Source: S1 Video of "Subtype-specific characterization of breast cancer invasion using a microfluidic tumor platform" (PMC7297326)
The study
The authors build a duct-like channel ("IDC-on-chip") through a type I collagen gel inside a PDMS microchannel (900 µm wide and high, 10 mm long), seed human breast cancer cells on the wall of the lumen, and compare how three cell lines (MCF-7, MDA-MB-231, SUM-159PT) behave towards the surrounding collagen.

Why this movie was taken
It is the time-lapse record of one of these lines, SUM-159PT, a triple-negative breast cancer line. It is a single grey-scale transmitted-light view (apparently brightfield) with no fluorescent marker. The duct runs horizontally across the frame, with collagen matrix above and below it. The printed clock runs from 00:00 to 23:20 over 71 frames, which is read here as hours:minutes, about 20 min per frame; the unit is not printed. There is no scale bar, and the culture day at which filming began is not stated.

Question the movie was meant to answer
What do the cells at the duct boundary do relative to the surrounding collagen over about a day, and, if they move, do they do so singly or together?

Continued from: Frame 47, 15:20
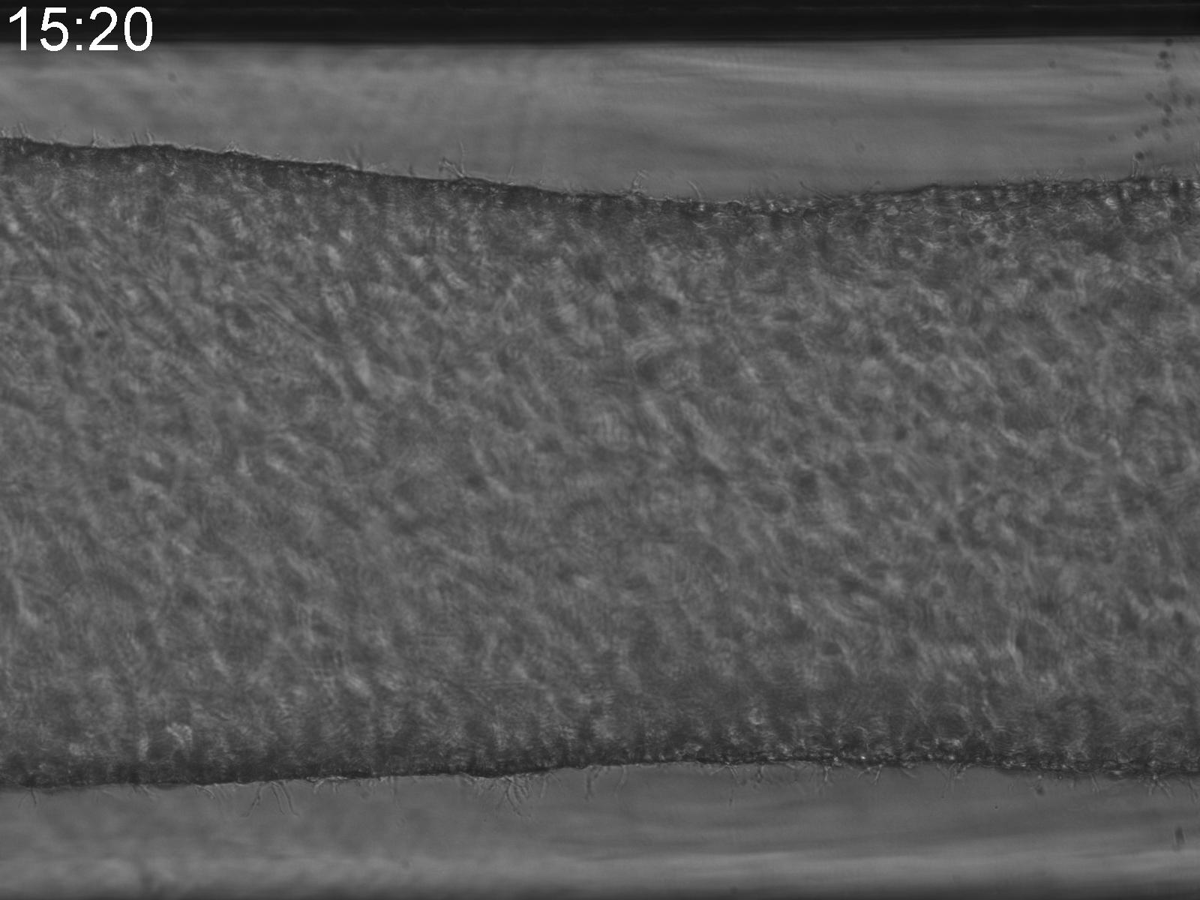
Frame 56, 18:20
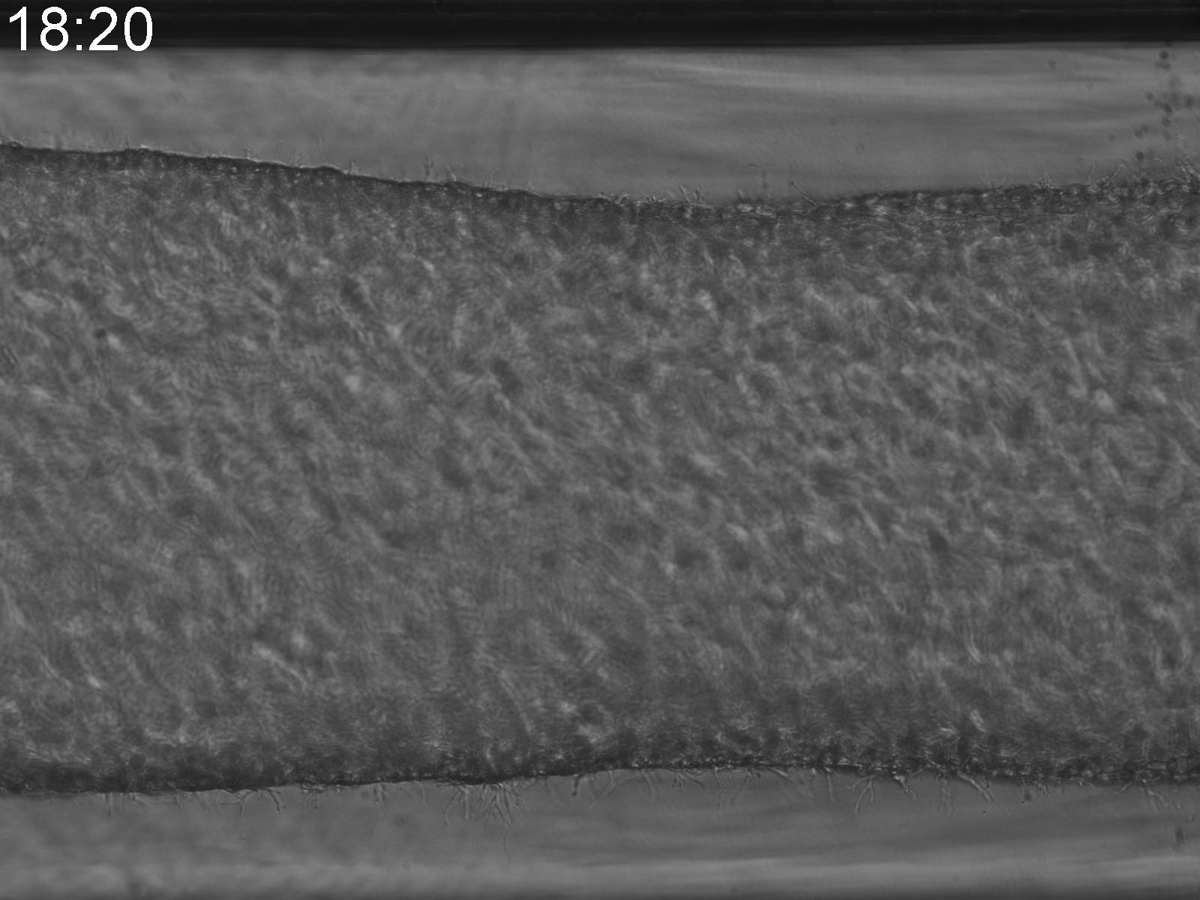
The lining cells have driven one site much deeper into the collagen. In the lower-wall tuft, just toward the wider part, a fine process lengthens from about 40 µm at 15:20 to 60 µm at 16:20 and 75-80 µm by 18:20, while a denser fan of shorter branches, about 40 µm deep, surrounds its base. In other work, breast cancer cells send out similar 30-100 µm protrusions that need actin and microtubules, grip collagen through integrin α2β1 and pull on it with myosin II [PMC10605924]; the same machinery is likely here but not shown. Several neighbouring cells may be extending protrusions from that tuft together, or one cell may be branching. No cell body visibly follows, so this is still not single or collective invasion.

Elsewhere turnover goes on. On the upper wall, the forked protrusion on the wider stretch is gone, while upright spikes stand at the narrowing. Farther toward the wider part of the lower wall, a small bright knot with short spikes forms on the border from about 16:40.

After allowing for drift, the duct widens by no more than about 1%. The shallow step on the lower border persists beneath the tuft at about 5 µm; traction or local matrix loss could produce it, but it is not an advancing front.

One bright, elongated cell near the lower wall holds its place from 16:00 to 18:20 while the texture around it changes, so rearrangement remains uneven.

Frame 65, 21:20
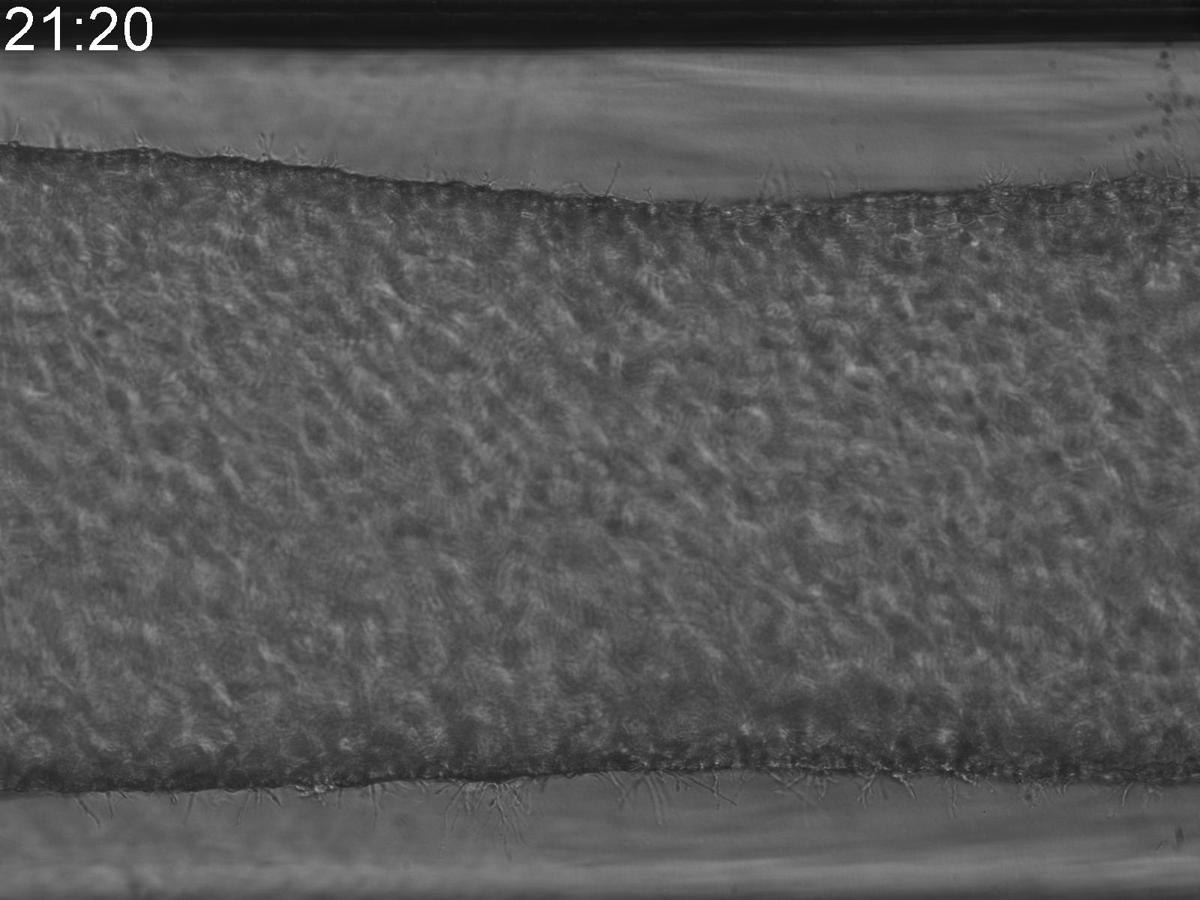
The lining cells now have their most extensive hold on the collagen, yet remain in the wall. Branched protrusions stand along most of the lower border by 21:20, and the dense tuft just toward the wider part, in place since about 12:20, keeps its longest tips at about 75-85 µm. It has therefore stopped deepening after its rapid growth before 18:20. Such persistence at one site suggests stable integrin grip, perhaps by several neighbouring cells, whereas the upper wall still turns over: a slanted thread of about 35 µm has appeared at its narrowing, and new upright spikes on its wider stretch.

Farther toward the wider part of the lower wall, the small bright knot on the border becomes more conspicuous from about 20:20, with short spikes around it. A separate low dome beyond it appears at about 20:20 and has flattened again by 21:20. Either may be a cell rounding or blebbing at the wall; neither has detached.

The duct no longer measurably widens, so outward pressure and gel resistance may be near balance. The shallow lower-border step beneath the tuft persists without growing, so it is not early collective advance. Inside, diagonally aligned cells keep rearranging.

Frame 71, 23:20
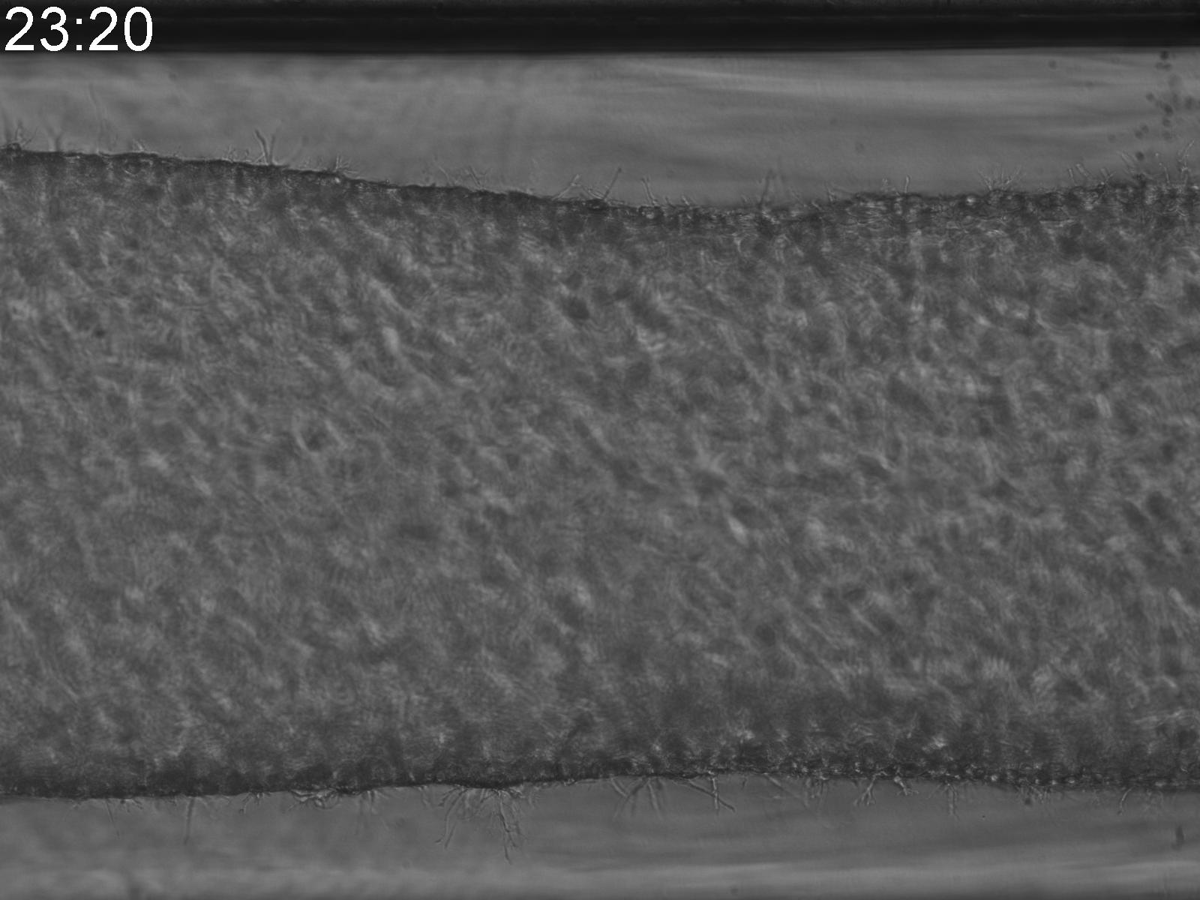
The lining ends the day gripping the collagen, and one cell or group starts to push a broader front into it. At the bright knot on the lower border, two spikes converge at about 22:00, and by 22:20-22:40 a smooth rounded outline, roughly 25 µm wide and 15-18 µm deep, spans them and stays to 23:20. It may be a cell body bulging outward, or a thin sheet of membrane stretched between spikes; it remains joined to the wall.

The dense lower-wall tuft still stands. Its main process looks thicker and more continuous, but its longest tip, about 75 µm, goes no deeper. Lasting adhesion without further advance suggests that the cell bodies, perhaps their stiff nuclei, cannot yet follow through the gel's pores. In other work, nuclear stiffness limits such passage and MT1-MMP widens the pores [PMC6015082]; neither is measured here. Elsewhere turnover continues: the forked protrusion on the wider upper wall is taller, an upright one is clearer near the narrowing, and an existing lower-wall spike toward the wider end lengthens from about 33 to 46 µm.

Both walls shift only with stage drift, so the widening remains stalled while lining cells keep rearranging.

Over this day, then, no cell visibly leaves the wall, singly or in a group. The cells show sustained probing, a modest outward shift and small local bulges. Exits out of focus, or later, could be missed.

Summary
SUM-159PT cells line a collagen tunnel and test the gel with thin projections, probably actin-driven and held by integrins. At 00:00 both borders were nearly smooth. Short spikes appeared by 01:00, and by 03:40 both walls carried them. From 09:20 they were longer and often branched. Many were withdrawn, but one dense lower-wall tuft gathered between 10:20 and 12:20 and lasted to 23:20. Its longest tip grew from about 40 µm at 15:20 to 75-80 µm by 18:20, then went no deeper. At two other lower-wall sites a broader front pressed into the gel: a group of rounded cells bulged about 10 µm from 02:40 and had flattened into the border by 07:40, and a rounded outline 15-18 µm deep appeared by 22:40 and was still there at the end. The lining cells kept rearranging locally, with no clear net flow along the duct.

The duct widened by roughly 10% (about 60 µm), both walls moving toward the channel edges. About 12-18 µm came in the first hour, when settling or focus may contribute; most of the rest came between 03:40 and 12:20, and then it nearly stopped. Most dark specks keep fixed image positions and lie in the optics. Two small bodies in the lower gel instead move with the channel and stay put as the wall approaches, so if they lie within the gel, the collagen ahead of the wall is compressed or lost. Pressure, crowding, traction and matrix loss remain possible causes.

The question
The movie answers this partly. Over about 23 hours the boundary cells extend increasingly long, branched protrusions into the collagen, but at the visible margins no cell body clearly leaves the wall, singly or in a connected group. Comparing 00:00, 09:20, 18:20 and 23:20 shows this best. The lining does move outward as a coherent border, mainly between 03:40 and 12:20, but this could be gel displacement rather than collective invasion. The early bulge was a group of rounded cells that the surrounding wall caught up with; the late one may be a single cell body or a membrane sheet. Whether these cells would eventually invade singly or together is therefore unresolved. Exits above or below the focal plane, or after 23:20, would be missed, and overlapping cells hide how neighbours are connected.

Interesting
1. Protrusion without entry. Tips lengthen for most of a day while cell bodies stay. In spheroids of another breast cancer line, protrusions of 30-100 µm grip collagen through integrin α2β1 and pull the cells out through a basement membrane [PMC10605924], so these may be an early stage of entry. Nuclear confinement, too little proteolysis or retention by neighbours could explain the delay. I am confident of the pattern, not the cause. Image F-actin, microtubules and nuclei in 3D for longer; vary collagen pore size, and inhibit or overexpress MT1-MMP.

2. A lasting protrusive site. The lower-wall tuft persists for about 11 hours while other spikes turn over, and the border beneath it bulges by about 5 µm. It could mark a leader cell, several cooperating neighbours or locally softer collagen. Persistence is fairly certain; cell number is unknown. Mosaic membrane labelling, integrin-β1 blocking and fibre reflectance imaging would separate these.

3. Early widening and oblique alignment. The duct expands and then stalls while elongated cells lie diagonally to its axis. Crowding or traction may drive expansion, and alignment might direct force around the duct. Widening after the first hour (about 7%) is fairly certain, though focus may contribute; a link is speculative. Embed beads in the gel for 3D strain mapping, control lumen pressure, and inhibit proliferation, myosin or proteases separately.

